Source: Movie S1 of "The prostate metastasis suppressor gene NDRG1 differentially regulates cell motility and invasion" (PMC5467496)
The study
The authors use stable lentiviral shRNA to knock down NDRG1, a gene known as a prostate metastasis suppressor, in several human cell lines, and compare the knockdown cells with their parental lines in culture assays of cell behaviour.

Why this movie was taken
It compares live parental and knockdown cells of RWPE, an immortalised, non-cancerous human prostate epithelial line. Cells were plated on 60 mm tissue culture dishes and left to adhere overnight; the methods say plates for this imaging were coated with a fibronectin/collagen mix or Matrigel, but not which was used here. Transmitted light, no fluorescent marker; the methods say phase contrast, though the frames have a shaded-relief look. Left panel, labelled RWPE: parental. Right panel, labelled RWPE KD: NDRG1 knockdown. Each has an unlabelled close-up inset at lower left. The methods give one image every 10 s for 5 min, but it is unsure that this applies to this file. No clock or scale bar.

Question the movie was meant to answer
How do the cells and their edges behave over time, and does this differ between parental and NDRG1-knockdown cells?

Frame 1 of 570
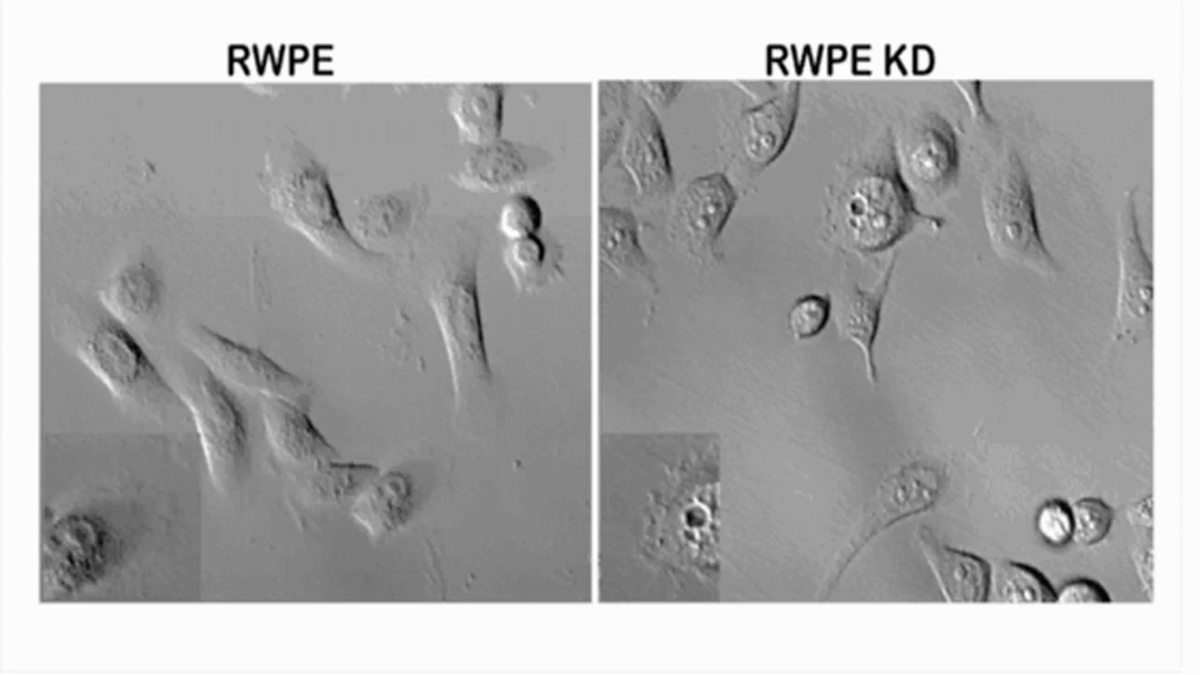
Prostate epithelial cells have settled on the dish and spread at low density, leaving much of their margin free to protrude, so their edges can be compared with and without NDRG1. In such cells, integrins grip the matrix, actin polymerisation pushes out thin lamellipodia, and myosin II contraction pulls in the rear; edge behaviour reflects the balance between these. Work in other cells links NDRG1 to actomyosin signalling through ROCK and to E-cadherin recycling, so its loss could plausibly alter protrusion, adhesion or cell contacts.

At this moment the parental cells are mostly elongated, and several lie end to end or side by side, with thick nuclear regions thinning into broad, faint skirts of cytoplasm. Knockdown cells are also well attached, with clear nuclei and nucleoli; several are polygonal or spindle-shaped, and some extend narrow tails, probably retraction fibres or trailing processes. One large cell holds conspicuous vacuoles and has a rough, granular fringe, and the inset appears to enlarge this edge. Both populations include rounded, refractile cells, some in pairs, which could be dividing, newly divided or poorly attached.

The shapes suggest polarity, but a single frame cannot show which edges are advancing, ruffling or retracting, and the variety within each panel is too large to assign a shape difference to NDRG1 loss.

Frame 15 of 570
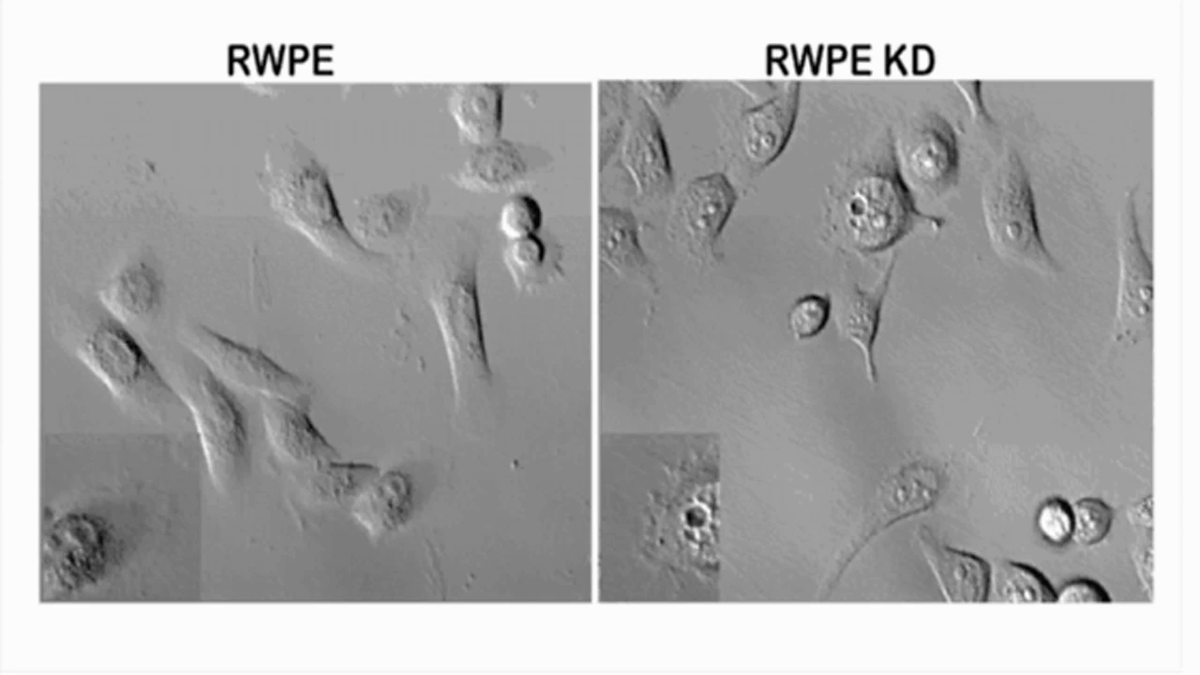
Neither population visibly changed over this interval. Parental cells keep the same outlines and faint cytoplasmic skirts. Among the knockdown cells, the narrow tails, the short knobbed process on the vacuolated cell and its granular fringe all stay in place, and the vacuoles keep their size and arrangement. The rounded pairs neither separate nor flatten.

This stillness does not show that the edges are inactive or that adhesion is unusually stable. In other epithelial cells, lamellipodia typically advance or withdraw by around a micrometre or a few per minute, so a short interval would produce little visible displacement at this magnification. Nor is this one held image: the picture refreshes faintly about every second frame, far more often than the 31 images that one every 10 s for 5 min would give. The elapsed time is therefore uncertain, and the interval gives no evidence yet for or against an effect of NDRG1 loss on protrusion or retraction.

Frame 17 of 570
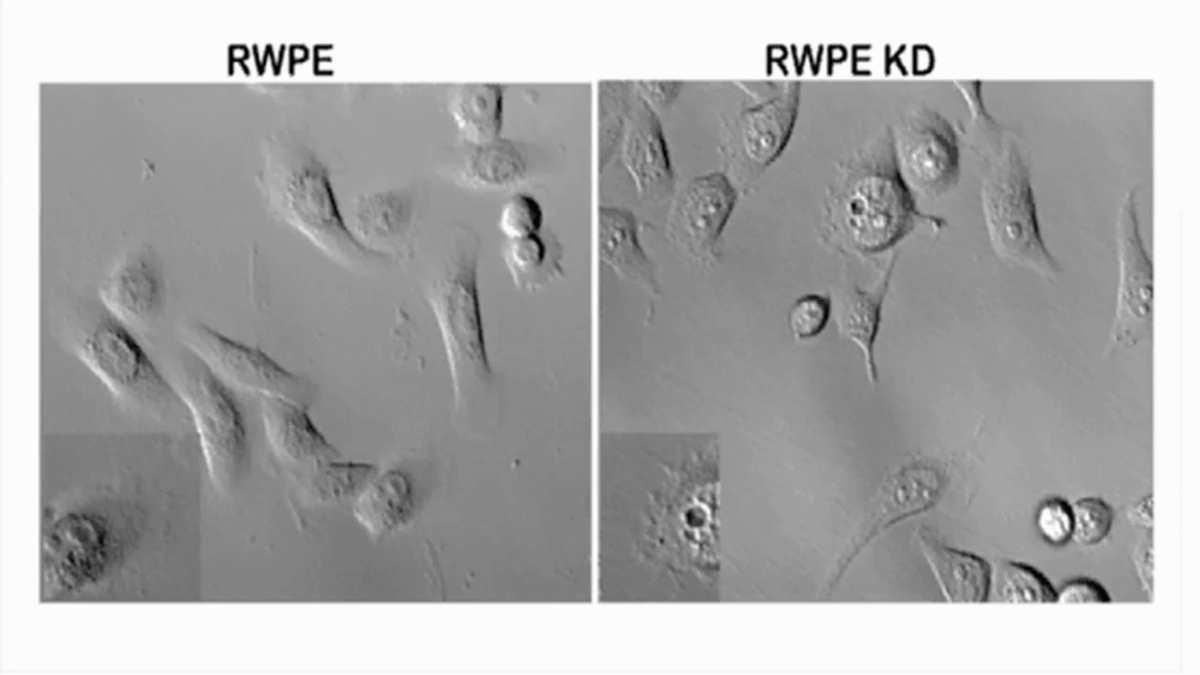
Neither population shows a resolvable change in shape or position over these two frames. The parental cells keep their thin cytoplasmic skirts and their contacts, and the knockdown cells keep their tails, vacuoles and rounded pairs. The upper parental cell's ragged margin looks smoother, but the empty dish smooths at the same moment, so this is an image refresh rather than lamellipodia ruffling or withdrawing.

The clearer view does support real structure at the knockdown edges: the vacuolated cell still has its granular fringe, and the long-tailed cell has a broad, faintly fringed end opposite its narrow tail. That asymmetry would fit an actin-rich front and a rear still held by adhesions, but neither end has moved, so its direction of travel remains a guess. There is still no evidence that NDRG1 loss changes edge dynamics.

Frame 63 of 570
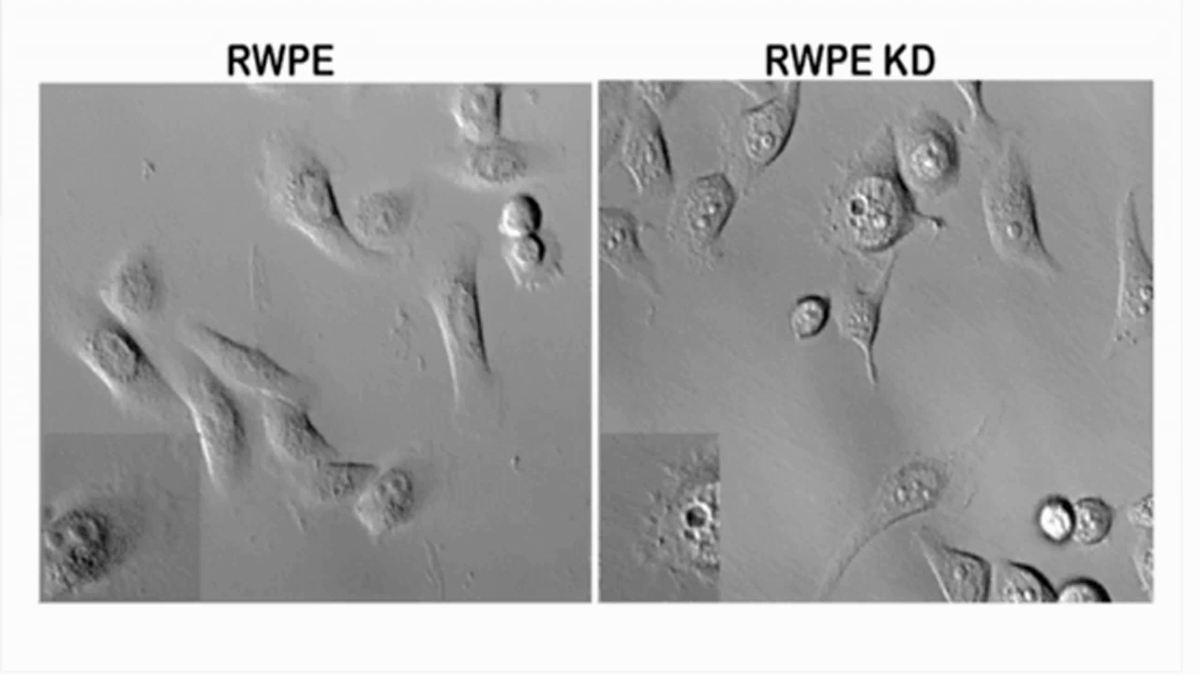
A loosely held parental cell shows the first clear edge event: the refractile member of the parental rounded pair grows a small, smooth bulge low on its side, near its partner, and still carries it at the end of the interval. This is probably a bleb. In other rounded cells, myosin II pressure pushes membrane outward where it parts from the actin cortex. The knockdown rounded pair shows no such bulge and barely moves.

Spread cells change less. The whole parental field begins to drift together, dish marks included, so only movement relative to those marks counts; by that measure the outermost cell of the central group has just begun to creep away from its neighbour. The knockdown fields stay put, but the vacuolated cell's fringe gains a soft, ruffled patch, an early hint that its edge is active while its knobbed process and body hold. The small cell's tail stays anchored.

A thin strand beyond the fringed end of the long-tailed knockdown cell is now clearer but no longer, so it has not visibly grown. It may be a filopodium, a retraction fibre or a line on the matrix, since similar lines lie away from cells in the parental dish. A retraction fibre would mean that end had withdrawn, which weakens my earlier guess that it is the front. No effect of NDRG1 loss is established.

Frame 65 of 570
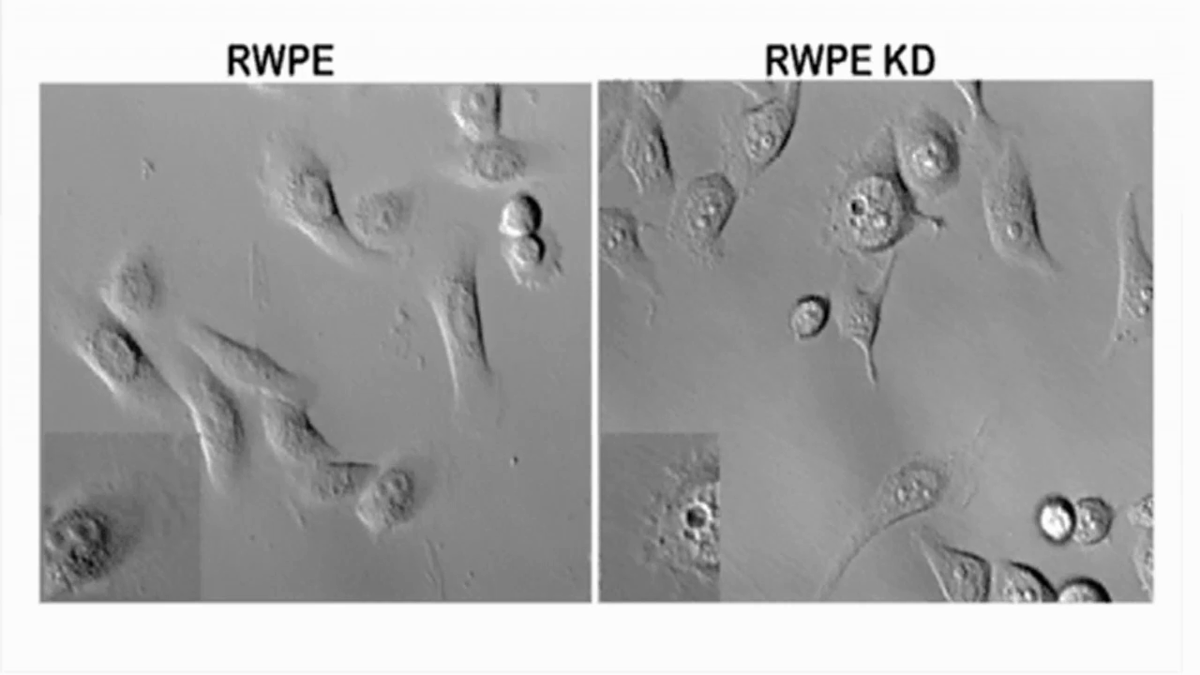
Neither population shows a resolvable change in shape, spreading or contact over these two frames. The parental cells keep their skirts and end-to-end contacts, and the knockdown cells keep their tails, fringe and vacuoles. The slight sharpening and displacement seen across the knockdown field affect cells and processes together, so they reflect an image refresh rather than migration.

The clearer view does show how the small tailed knockdown cell is probably held: its edge curves inward between two corners pointing toward the vacuolated cell, with the narrow tail at the opposite end. In other adherent cells, such concave edges form where actomyosin tension pulls the margin inward between adhesions. This cell may therefore be under tension between anchored points, its stillness reflecting balanced forces rather than inactivity. One such shape cannot show whether NDRG1 loss changes contractility, and no difference in edge dynamics is visible yet.

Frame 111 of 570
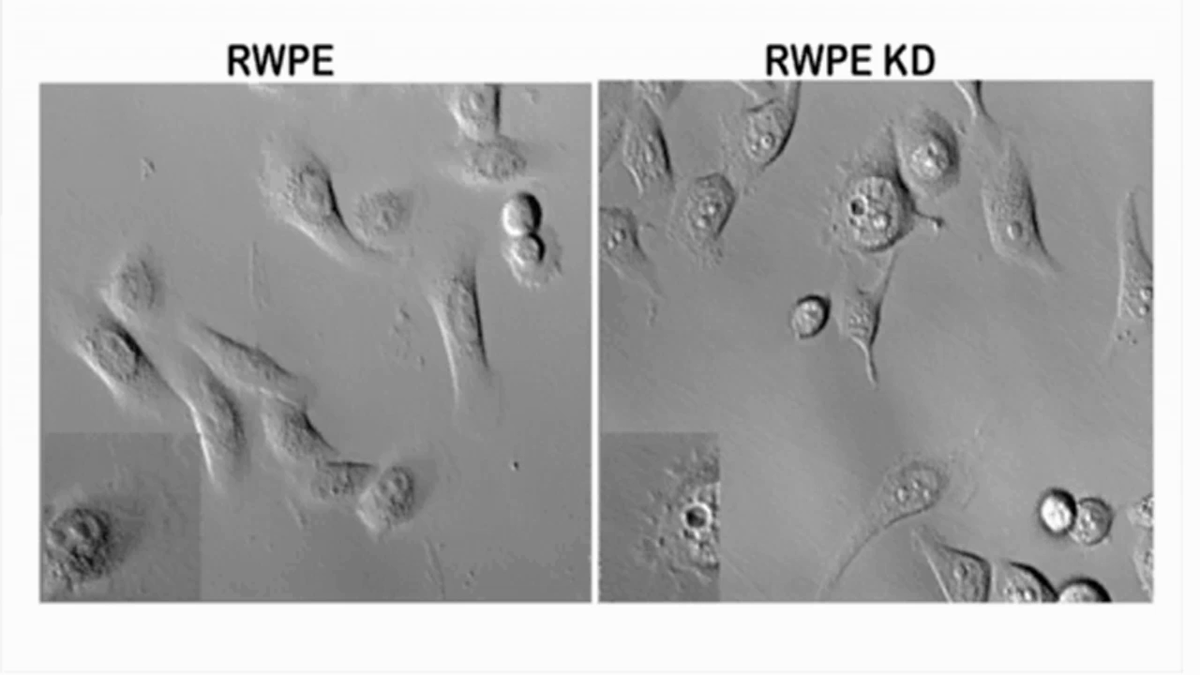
Most adherent cells hold their shape and grip, while loosely attached cells in both populations show the clearest changes. In the knockdown rounded pair near the spread cells, the bright, refractile member slides along its partner by about a fifth of its own diameter. The partner and the nearby spread cells barely move, which argues against stage drift in this field. The two stay touching, and neither flattens or develops a furrow, so this is probably a weakly anchored cell rolling or rocking rather than dividing. Its own cortical contraction or a current in the medium could drive it, and one such cell cannot be tied to NDRG1 loss.

On the refractile parental cell, the small side bulge shrinks and the outline is smooth again before the interval ends. Growth followed by withdrawal fits a bleb, in which actin and myosin reassemble beneath the membrane and pull it back.

The vacuolated cell keeps its knobbed process, and the small tailed cell keeps its concave edge and anchored tail, consistent with forces in balance. The strand beyond the long-tailed cell looks fainter, but fine detail varies with image quality, so retraction is not established. The outermost parental cell keeps creeping from its neighbour but still touches it, leaving no clear difference in edge dynamics.

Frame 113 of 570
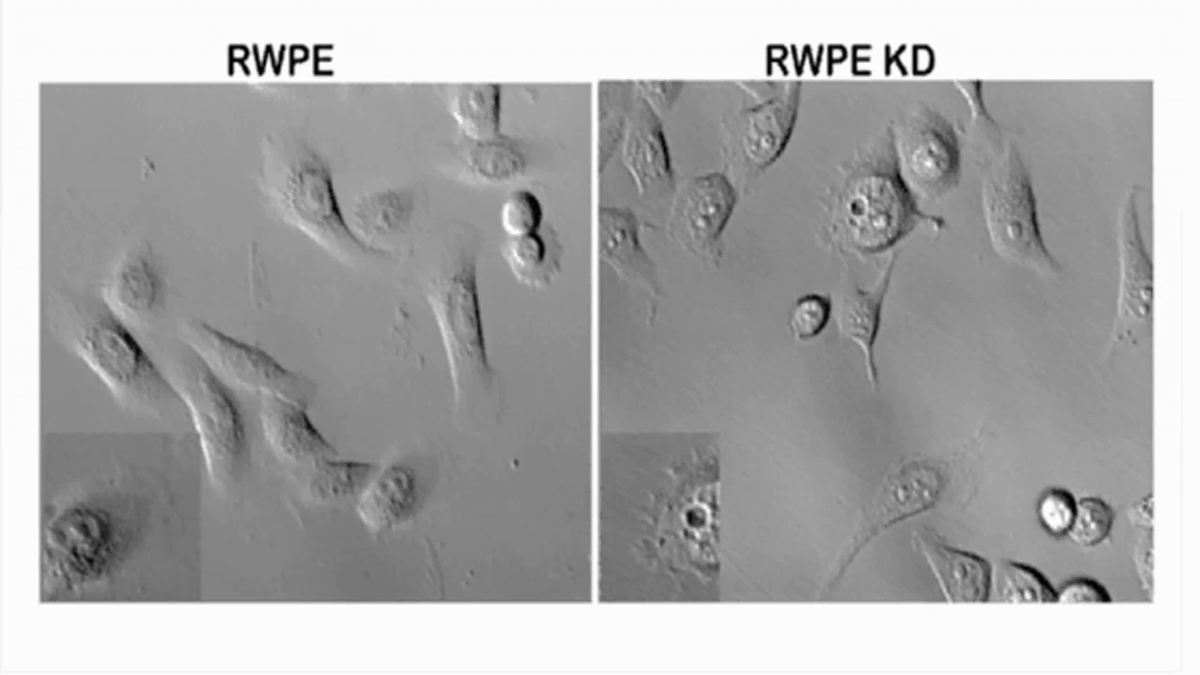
Neither population visibly moves or changes shape over these two frames. The knockdown pair's refractile member does not shift further along its partner, so the rocking noted earlier is either slow or intermittent. The strand beyond the long-tailed knockdown cell is distinct again along the same line as the image sharpens, so its earlier fading was a matter of image quality, not retraction.

The sharper view also shows how one parental cell meets its neighbour: the spindle-shaped cell in the central group ends in a thin, blunt sheet of cytoplasm bordering the next cell along a bright seam. The sheet is probably a lamella pressed against, or slightly overlapping, the neighbour. In other epithelial cells, such contacts often suppress local protrusion while cadherin adhesions form, but this movie cannot show whether a junction exists here. The sheet was already present and has not advanced, so there is still no evidence that NDRG1 loss alters edge dynamics.

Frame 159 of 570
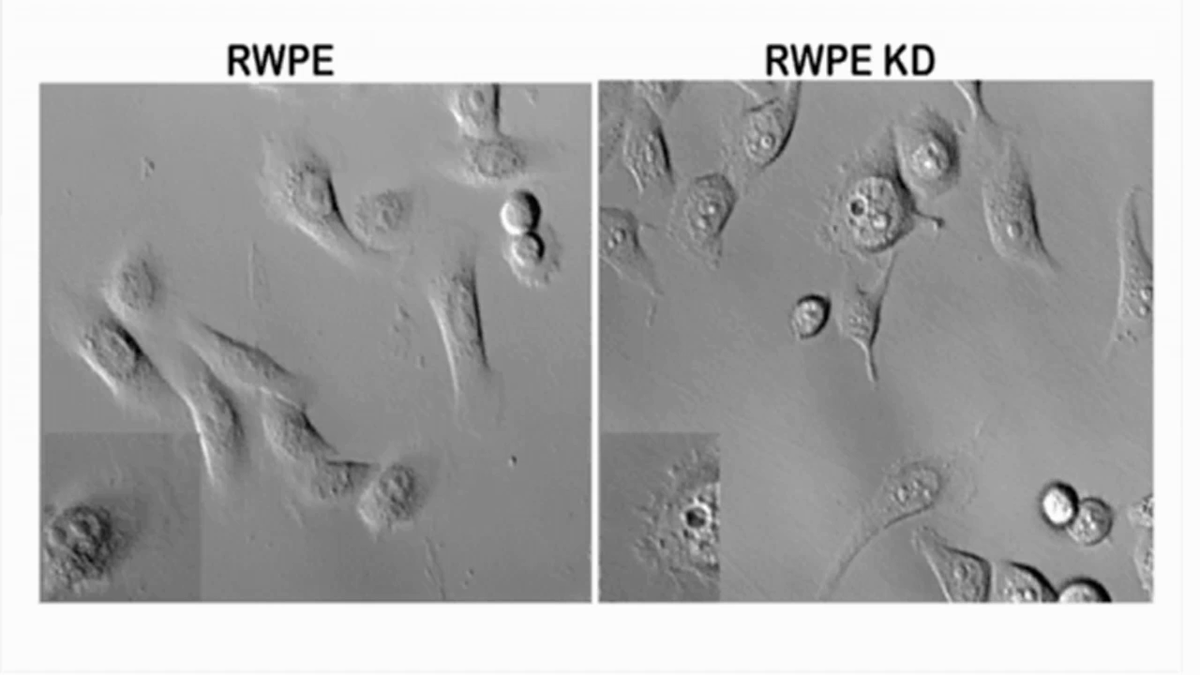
The refractile member of the knockdown pair is still moving along its partner. It slips back briefly early in the interval, then creeps on in its original direction by about a fifth of its diameter, while the partner and the spread cells stay in place. My last note left open whether this motion was slow or intermittent, and it now looks slow and uneven, with pauses and reversals. The cells remain in contact with no furrow or blebs, so weak attachment with rocking still fits best. A cell just out of division settling against its sister is also possible.

The outermost parental cell is migrating: measured against dish marks, its body creeps away from its neighbour toward its own broad, thin skirt, and its pointed rear corner becomes blunter. Probably the skirt is the leading lamella and myosin II is drawing in the rear as old adhesions release.

Spread knockdown cells show no matching displacement: the vacuolated cell keeps its knobbed process, and the small cell's concave edge and tail hold. The vacuolated cell's fringe nevertheless changes, its ruffled patch growing coarser, so firm anchorage there goes with a working edge. One migrating cell cannot establish an effect of NDRG1 loss.

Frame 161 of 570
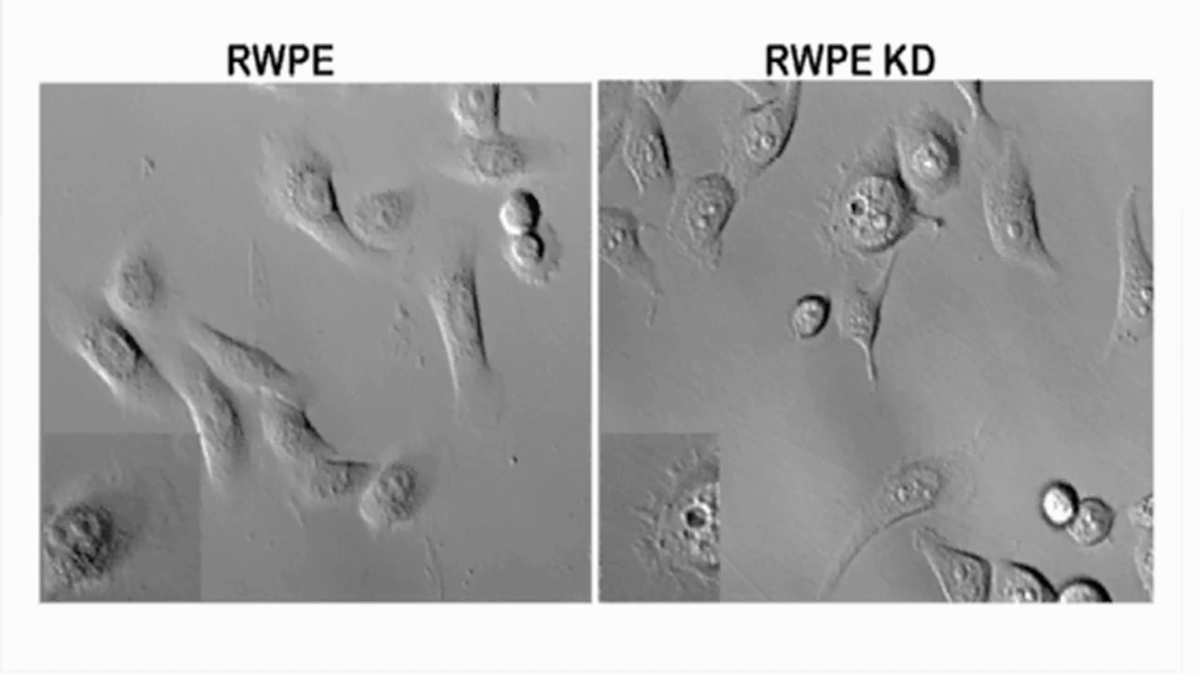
Neither population visibly moves or changes shape over these two frames, and the rounded knockdown pair shows no further resolvable shift. Fine detail sharpens across cells and empty dish alike, so it reflects an image refresh rather than new protrusion.

The clearer view shows that the elongated parental cell ends in a thin, rounded sheet beyond its thick body, probably a lamella spread by actin assembly and held by matrix adhesions. The sheet was already there and has not advanced, so it need not be a leading edge.

In the parental rounded pair, one cell sits within a scalloped, granular fringe while its partner is smooth and refractile. The fringed cell is therefore probably attached, either spreading out or rounding up and leaving retraction fibres behind. The vacuolated knockdown cell's fringe has finger-like projections in the enlarged inset, but because a parental cell also has a rough fringe, that feature alone cannot be assigned to NDRG1 loss.

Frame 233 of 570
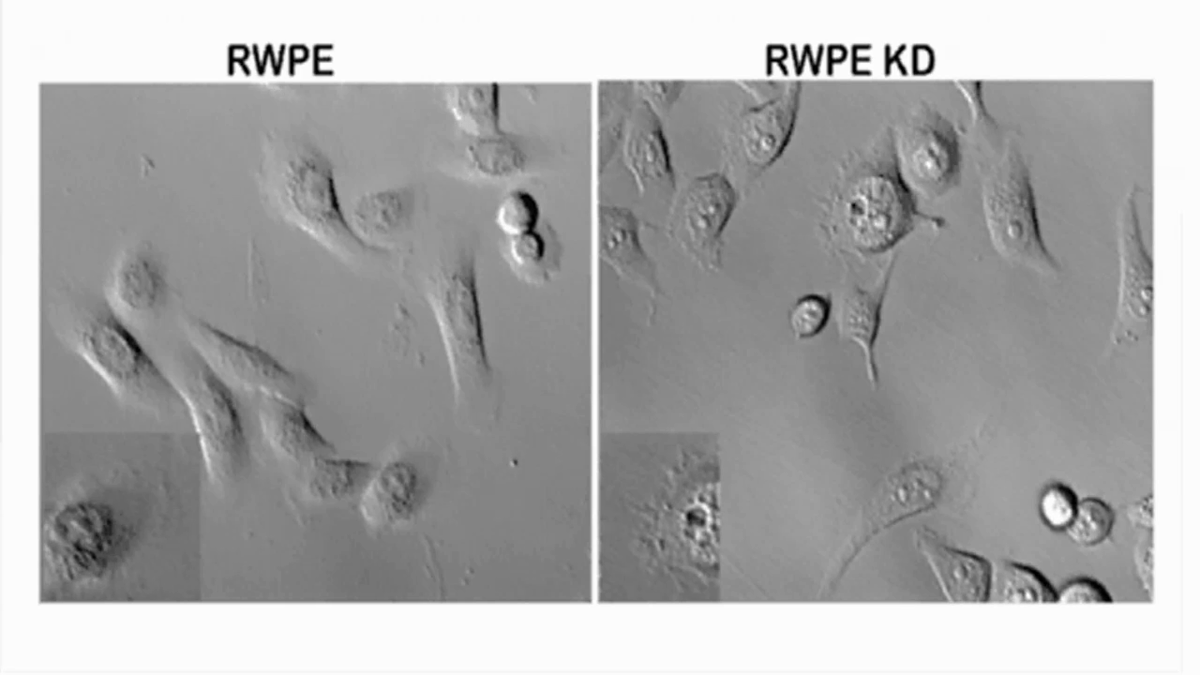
The vacuolated knockdown cell is remodelling its edge while its body stays anchored. In the enlarged view, slender finger-like projections lengthen from one part of the fringe and then become thinner and less distinct, while other parts of the fringe change pattern too. The vacuoles, including the round, dark, sharply rimmed one, and the knobbed process keep their shape and place, so this is not a change in focus or position of the whole cell. The fingers could be filopodia, which actin polymerisation extends, or folds at the rim of a thin lamella; their growth makes a purely passive fringe of retraction fibres less likely. There is no clear net advance.

The outermost parental cell keeps moving away from its neighbour, and a narrow strip of bare dish now separates most of their facing edges. The parental field as a whole also drifts, debris included, but this separation is between two cells and so is real. Probably the rear is releasing its adhesions faster than the contact can hold it.

The refractile parental cell carries a tiny bump on its side, and the knockdown pair's refractile cell stops and slips back slightly. The populations now look different, one creeping and one turning over its fringe on the spot, but these are single cells.

